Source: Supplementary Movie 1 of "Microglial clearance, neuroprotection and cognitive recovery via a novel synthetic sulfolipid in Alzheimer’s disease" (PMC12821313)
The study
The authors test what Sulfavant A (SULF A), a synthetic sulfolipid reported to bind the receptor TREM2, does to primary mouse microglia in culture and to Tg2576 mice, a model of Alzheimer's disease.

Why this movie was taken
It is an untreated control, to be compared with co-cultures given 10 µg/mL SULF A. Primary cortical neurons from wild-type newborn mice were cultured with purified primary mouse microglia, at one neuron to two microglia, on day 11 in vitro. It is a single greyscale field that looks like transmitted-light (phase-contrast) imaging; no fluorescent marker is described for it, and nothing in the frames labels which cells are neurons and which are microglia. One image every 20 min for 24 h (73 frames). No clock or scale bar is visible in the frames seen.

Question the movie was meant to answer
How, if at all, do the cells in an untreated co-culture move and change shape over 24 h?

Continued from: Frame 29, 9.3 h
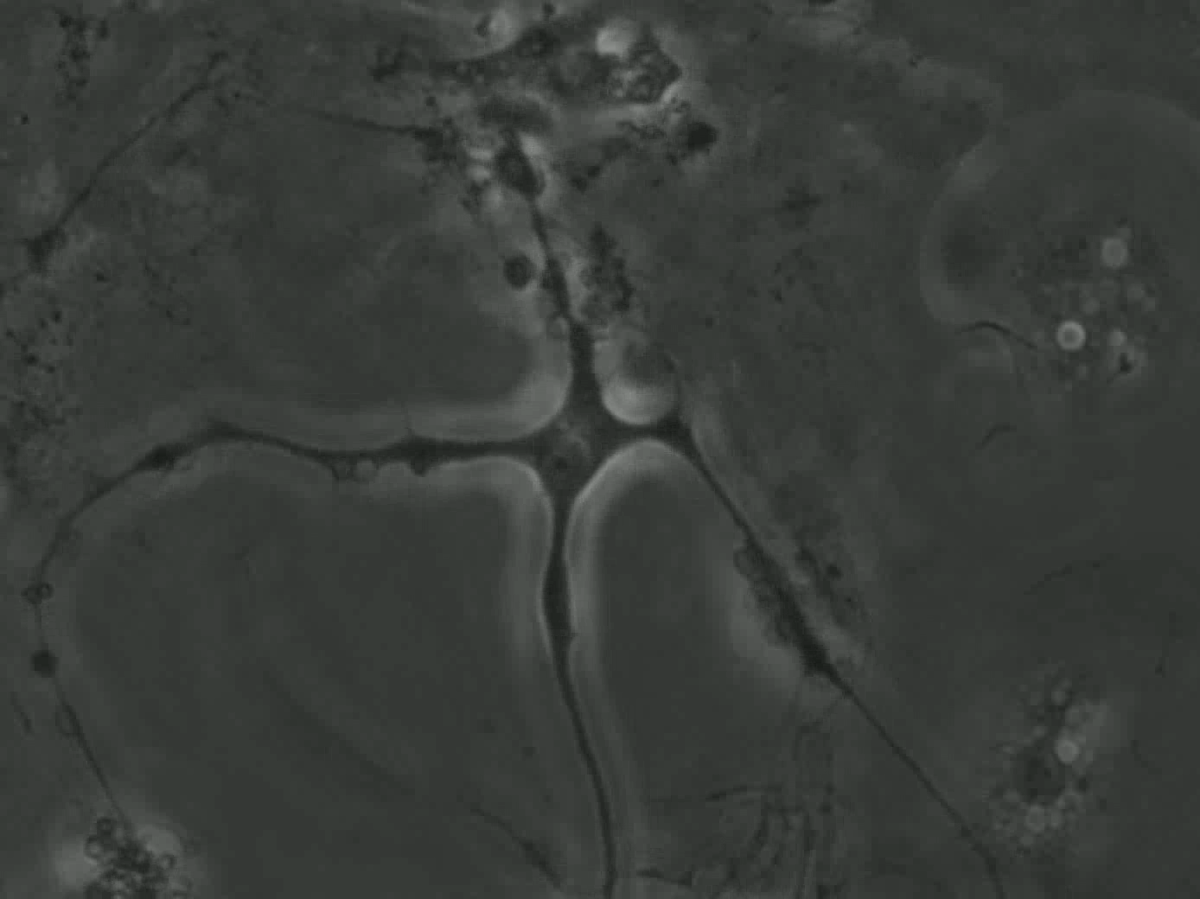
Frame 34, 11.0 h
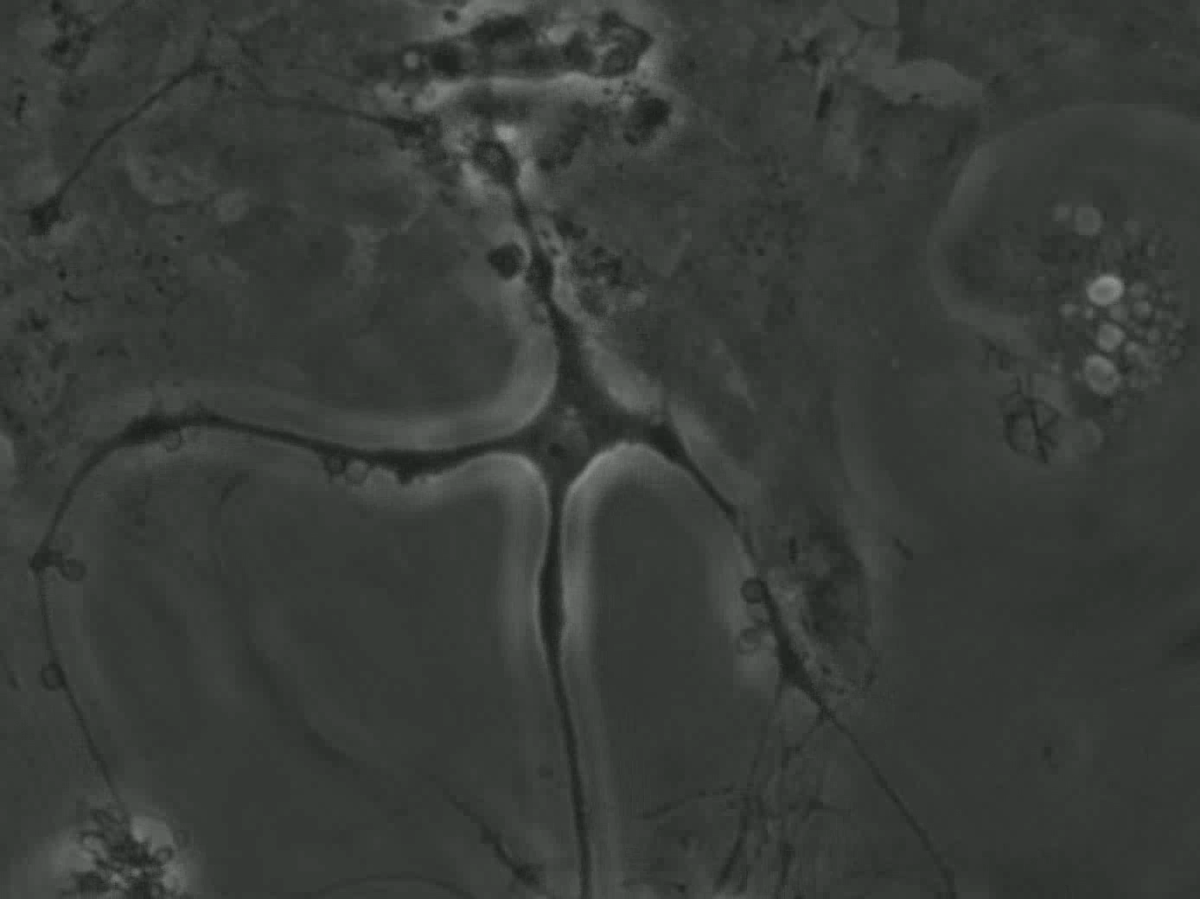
The neuron's soma remodels where its upper and branched processes meet: their deep, rounded notch begins to narrow by 10.0 h and is a shallow slope from 10.3 h. The soma edge has probably advanced between them as tension and adhesion shifted, though a faint neighbouring body leaving the notch could contribute. The branched process stays continuous but loses its straight course, bending inward beside granular material that becomes a broad oval body by 10.7 h. This fits a phagocyte pressing or pulling on it, but no uptake is visible.

The lower vacuolated cell elongates at 9.7 h and has almost left the field by 10.3 h, confirming its motility. In the upper one, vacuoles gather and more large ones become visible, consistent with endolysosomal rearrangement or fusion, or with focus. Fine strand-like material lies against this cell as a compact tangle by 11.0 h, perhaps debris being gathered; ingestion is not shown.

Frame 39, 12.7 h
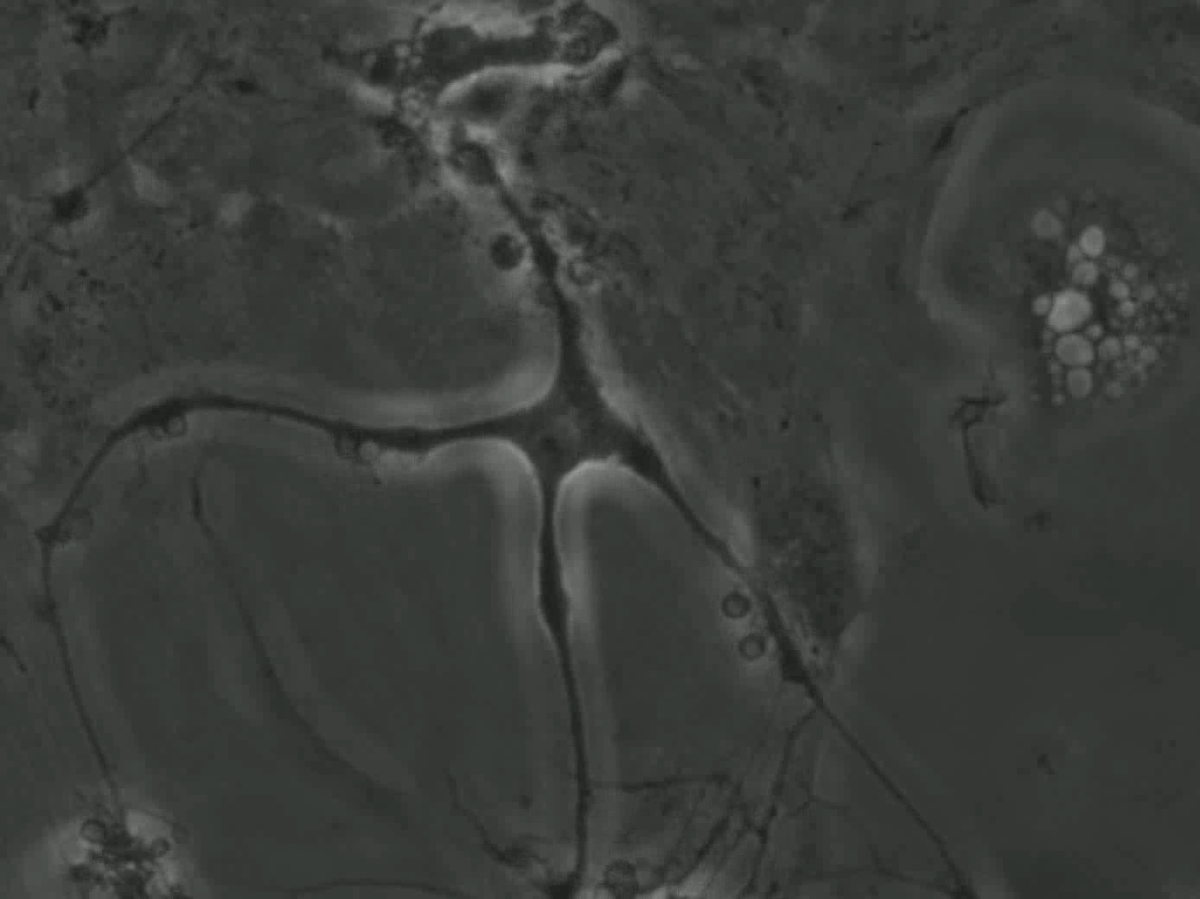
The neuron's soma keeps filling the angle between its upper and branched processes. The shallow slope becomes an almost straight edge by 12.7 h, supporting soma advance over mere departure of a neighbouring body. The branched process loses its inward bend and pulls straight while the oval granular cell stays beside it, so any pressing or pulling was reversible. Two small round bodies sit slightly apart from this process from 11.3 h, so they are probably not cargo inside it.

The tangle beside the upper vacuolated cell unfolds from 11.3 h, fades, and is an elongated strand outside the vacuole cluster by 12.7 h. That weakens the idea of debris being gathered for uptake. The cell's vacuoles still rearrange, and an enlarged one at 12.3 h could reflect fusion or focus.

The granular cell beside the upper process draws in against it after 11.7 h. Near the cluster, the kinked neurite's cluster-side arm is lost from view by 12.7 h, through detachment or defocus.

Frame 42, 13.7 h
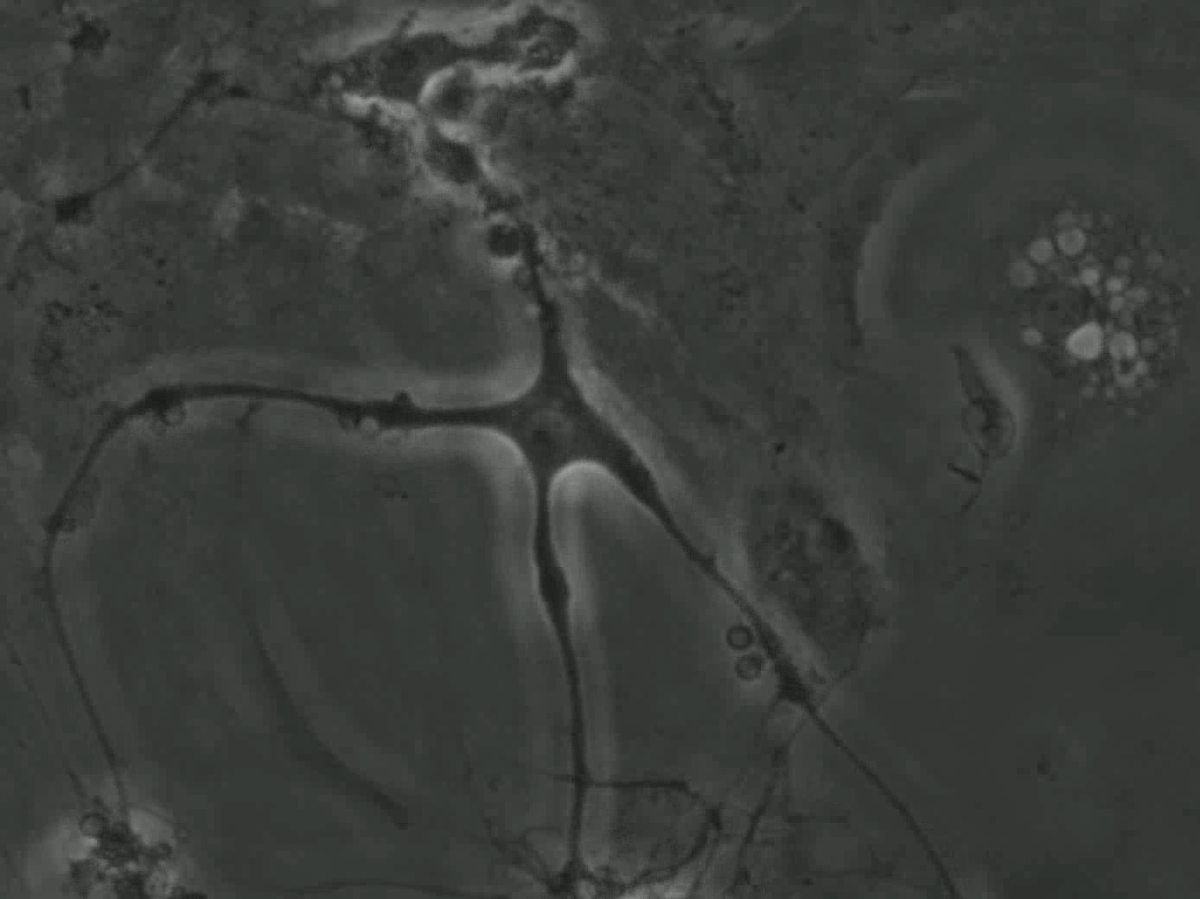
The neuron's soma now moves toward the cluster and its lateral process, while all four main processes stay attached. Its lateral process straightens and darkens near the soma. The thick part of its upper process slims and shortens, leaving a narrow stretch beside the compact body, which now lies against it. Cytoplasm may be drawing back along a stretch under tension, though overlapping granular cells obscure the far part. A small bump appears on the lateral process at 13.0 h and persists, perhaps a local protrusion or an attached body.

The upper vacuolated cell extends its skirt toward the neuron as its vacuoles disperse. The strand outside it shortens, is lost from its place at 13.3 h, and a spindle-shaped, vesicle-bearing body lies there by 13.7 h, probably a small motile cell, possibly carrying debris. The oval granular cell broadens without visible uptake.

The kinked neurite's cluster-side arm is traceable again, so its earlier loss was probably defocus. Below the lateral process, a curved neurite's upper end disappears between 13.0 and 13.3 h, through retraction or focus.

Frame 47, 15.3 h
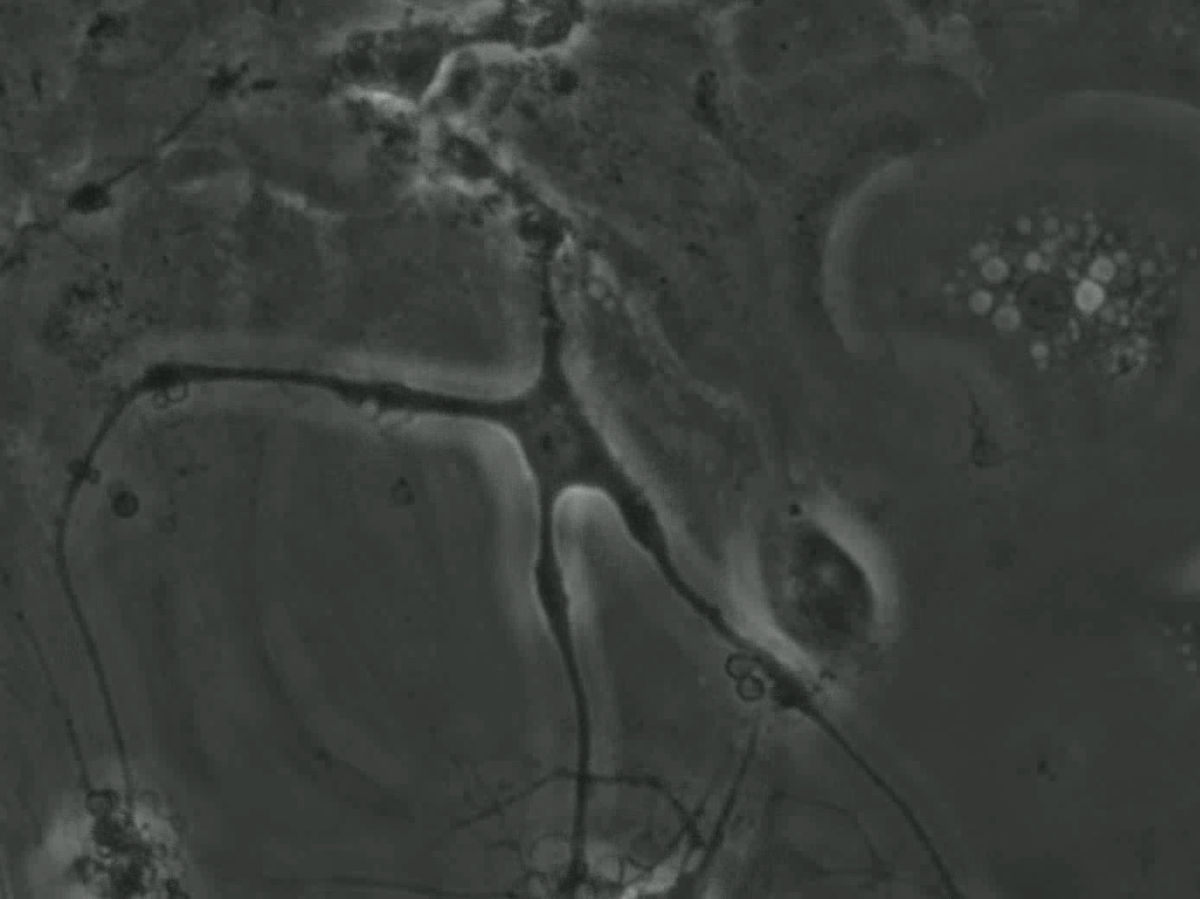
The oval granular cell beside the neuron's branched process, probably a phagocyte, contracts quickly. It stays broad and flat until 14.7 h, then becomes compact, dark and strongly haloed from 15.0 h. Actomyosin contraction with loosened adhesion fits; rounding before division or death is possible, but neither is visible. Alongside it, the branched process bows away from the cell and thickens near the soma, so its tension has probably eased.

The neuron has begun to fill the angle between its branched and lower processes: the fork moves outward until its distance from the nucleolus is roughly one nuclear width, about twice that at 13.7 h. Cytoplasm is probably advancing into the angle, or the two process bases are drawing together. The two round bodies close up and end touching the branched process, without visible uptake.

A fine edge lengthens from the vesicle-rich material beside the upper process toward the contracting cell, perhaps a thin cell margin. The compact body opposite flattens onto the upper process, which stays continuous.

The upper vacuolated cell advances its skirt toward the neuron, its vacuoles now surrounding a probable nucleus. The spindle-shaped body outside it vanishes by 14.0 h, and thin fragments appear in different places, so loose debris now seems likelier than a motile cell. Vacuoles at the field edge may mark the departed cell returning.

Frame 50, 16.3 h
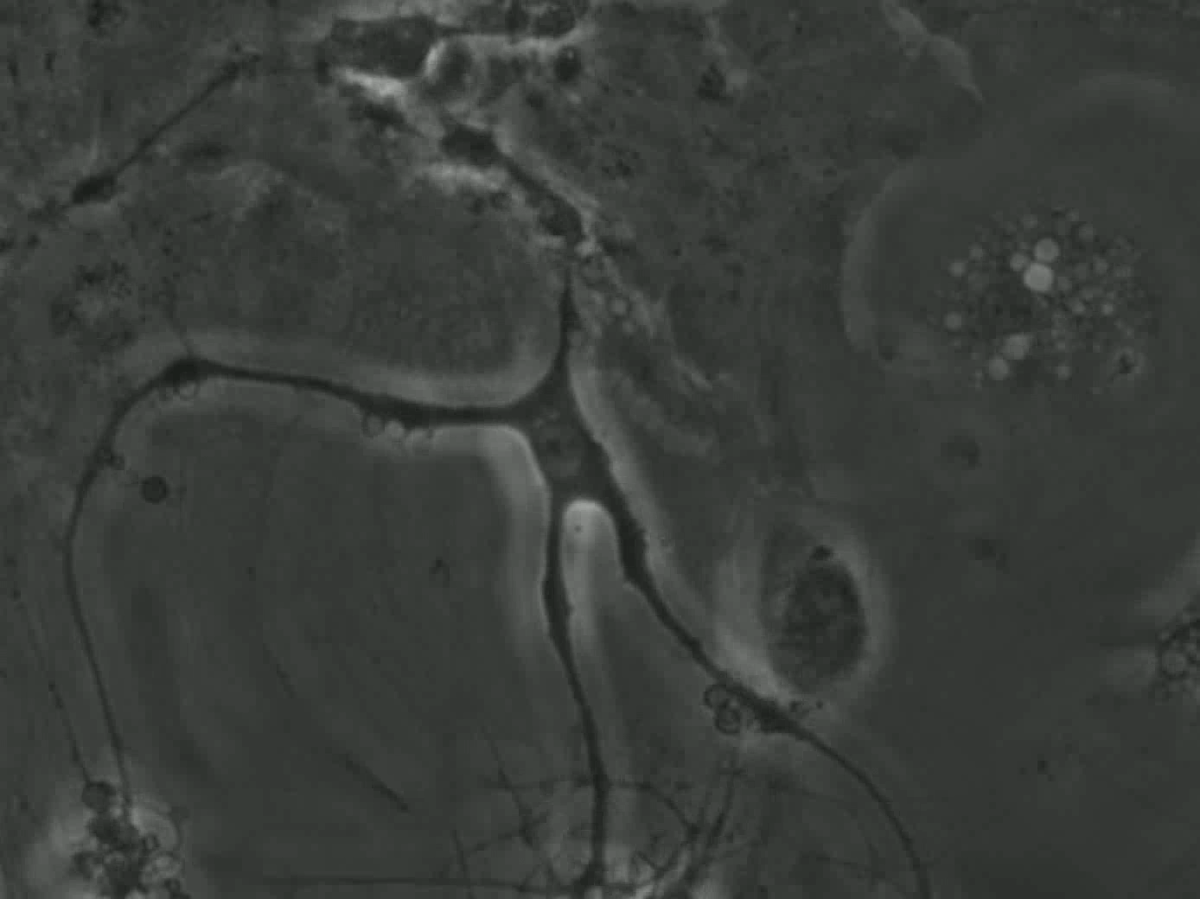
The oval granular cell beside the neuron's branched process is loosening again. It lengthens against the process by 15.7 h, then by 16.3 h is an evenly granular oval with a weaker halo. It neither divides nor visibly breaks up, so rounding before division or death now looks less likely than reversible contraction. The fine edge reaching toward it shortens after 15.7 h, as a retracting margin would.

The neuron's arbor shifts unevenly. The fork between its lower and branched processes keeps moving outward while the nucleus hardly shifts, so the filling of that angle continues. Its lateral bend draws toward the soma while the far end stays attached at the granular material, and a nearby round body moves with the bend, so it is probably tethered. The upper process narrows to a thin taper near the cluster, probably under tension. A short spike persists on the branched process from 15.7 h, probably actin-driven, while its far strand swings.

A vacuole-packed cell enters the field by 15.7 h, then partly withdraws, consistent with the departed cell exploring locally. In the upper vacuolated cell, vacuoles scatter and the probable nucleus is obscured.

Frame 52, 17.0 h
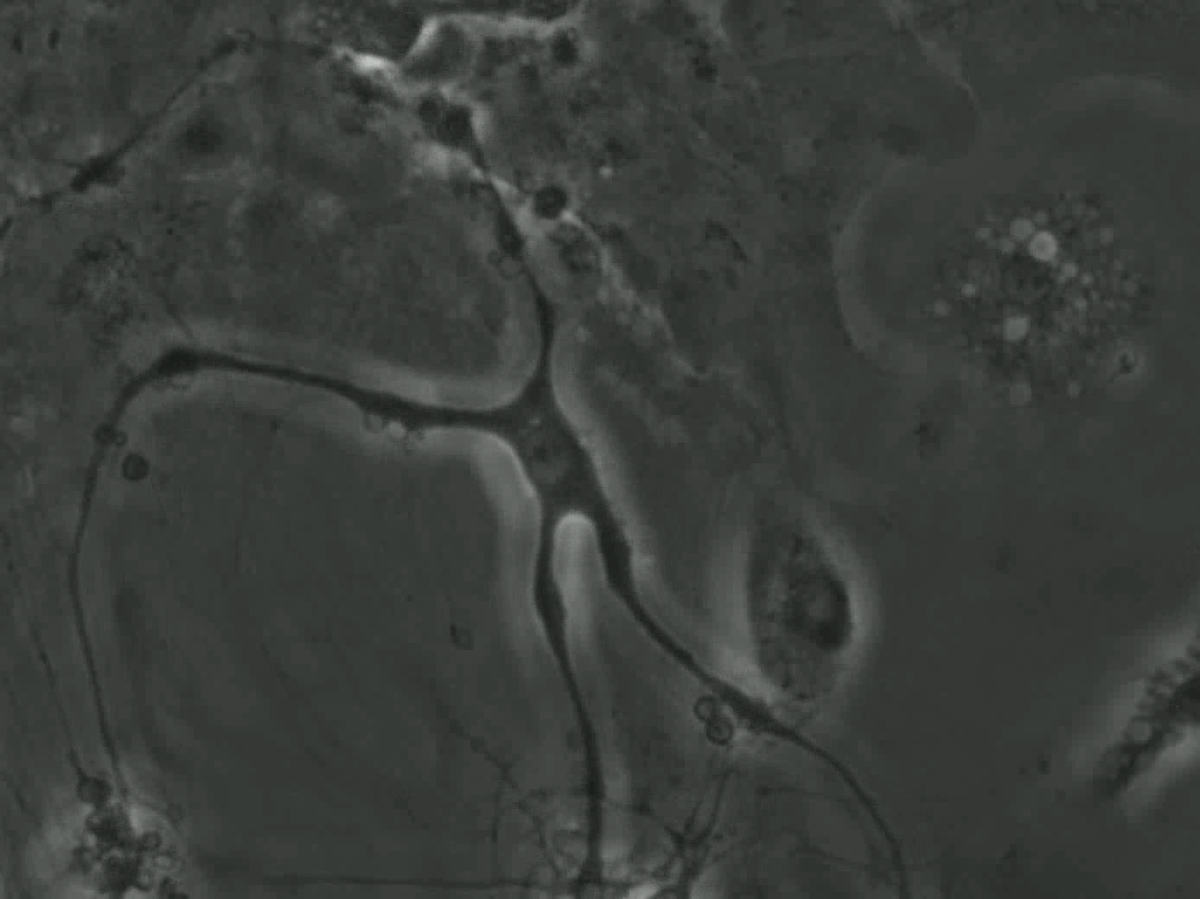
The neuron's upper process re-establishes a clear, continuous course to the cluster. At 16.3 h it seemed to end in a thin taper beneath granular material. By 16.7 h a straight dark shaft, with a swelling along it, joins the soma to the cluster, and a dark round body lies off to its side. The taper I attributed to tension was therefore at least partly overlap. The shaft probably swung free as the granular neighbour shifted; that neighbour gathers into an oval body by 17.0 h, without visible uptake. The soma drifts slightly toward the lateral process, and the round body near the lateral bend keeps moving with its bead, supporting a tether.

The vacuole-packed cell at the field edge spreads flat at 16.7 h, then becomes a thick, dark, haloed spindle by 17.0 h, probably through fast actomyosin contraction. The oval granular cell elongates and a dark rounded core stands out, possibly its nucleus, consistent with respreading rather than death.

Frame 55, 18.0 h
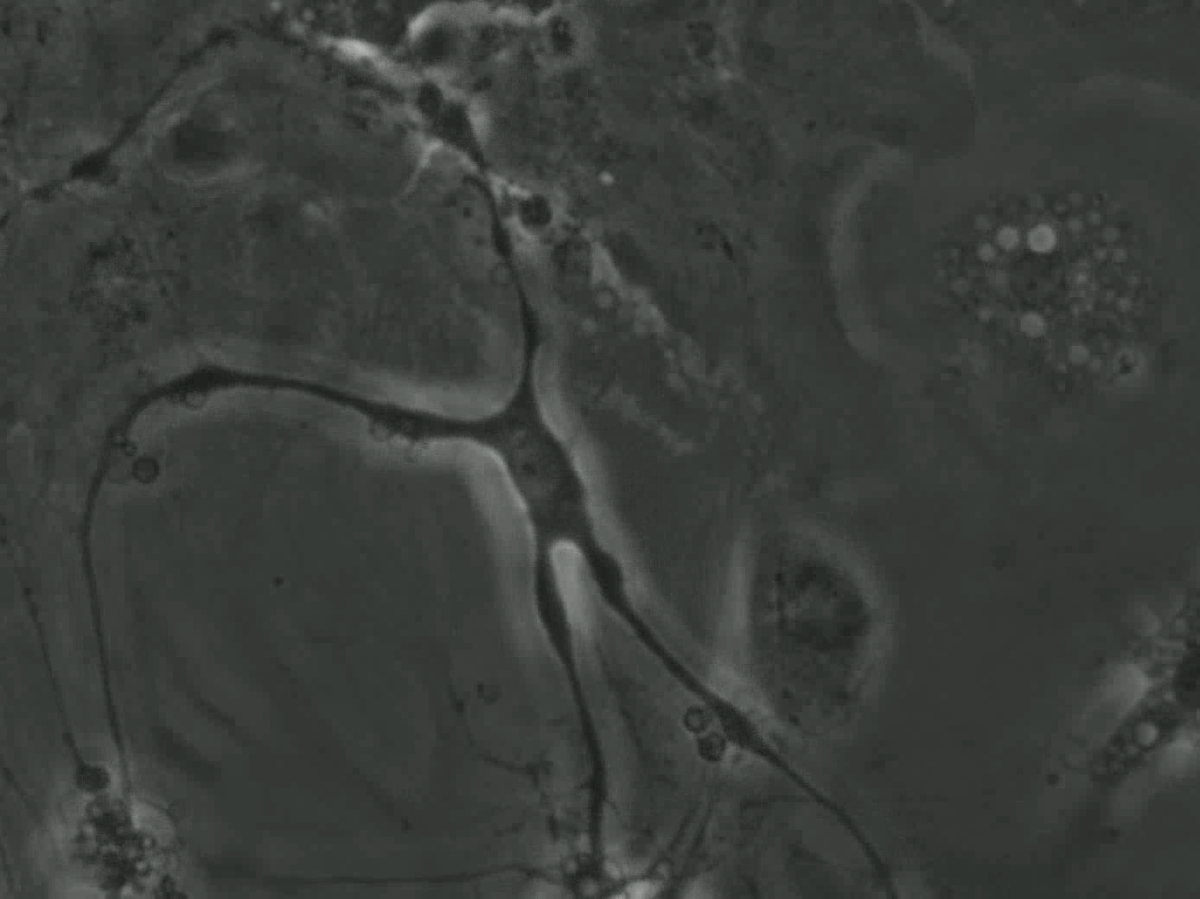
The vacuole-packed glial cell at the field edge makes a rapid exploratory sortie. By 17.3 h its thick spindle has lengthened far into the field; by 17.7 h it is drawing back, and by 18.0 h only a broader, vacuole-filled part remains. Growth and withdrawal within an hour fit protrusion followed by contraction in a motile, probably microglial cell. The oval granular cell instead flattens, its core less distinct and its margin wider by 18.0 h, which further supports respreading rather than death.

The neuron's soma now slides away from the cluster. The fork between its lower and branched processes moves the same way but about twice as far as the nucleus, so the soma is lengthening into that angle as well as being carried. Its upper process thins near the soma and its lateral bend draws inward, so tension is probably pulling the soma while the outer arbor stays attached. The granular neighbour's oval outline dissolves into a strip of vesicles, and the dark round body closes on the upper shaft without visible uptake. In the upper vacuolated cell, several large vacuoles become clearer, through fusion, swelling or focus.

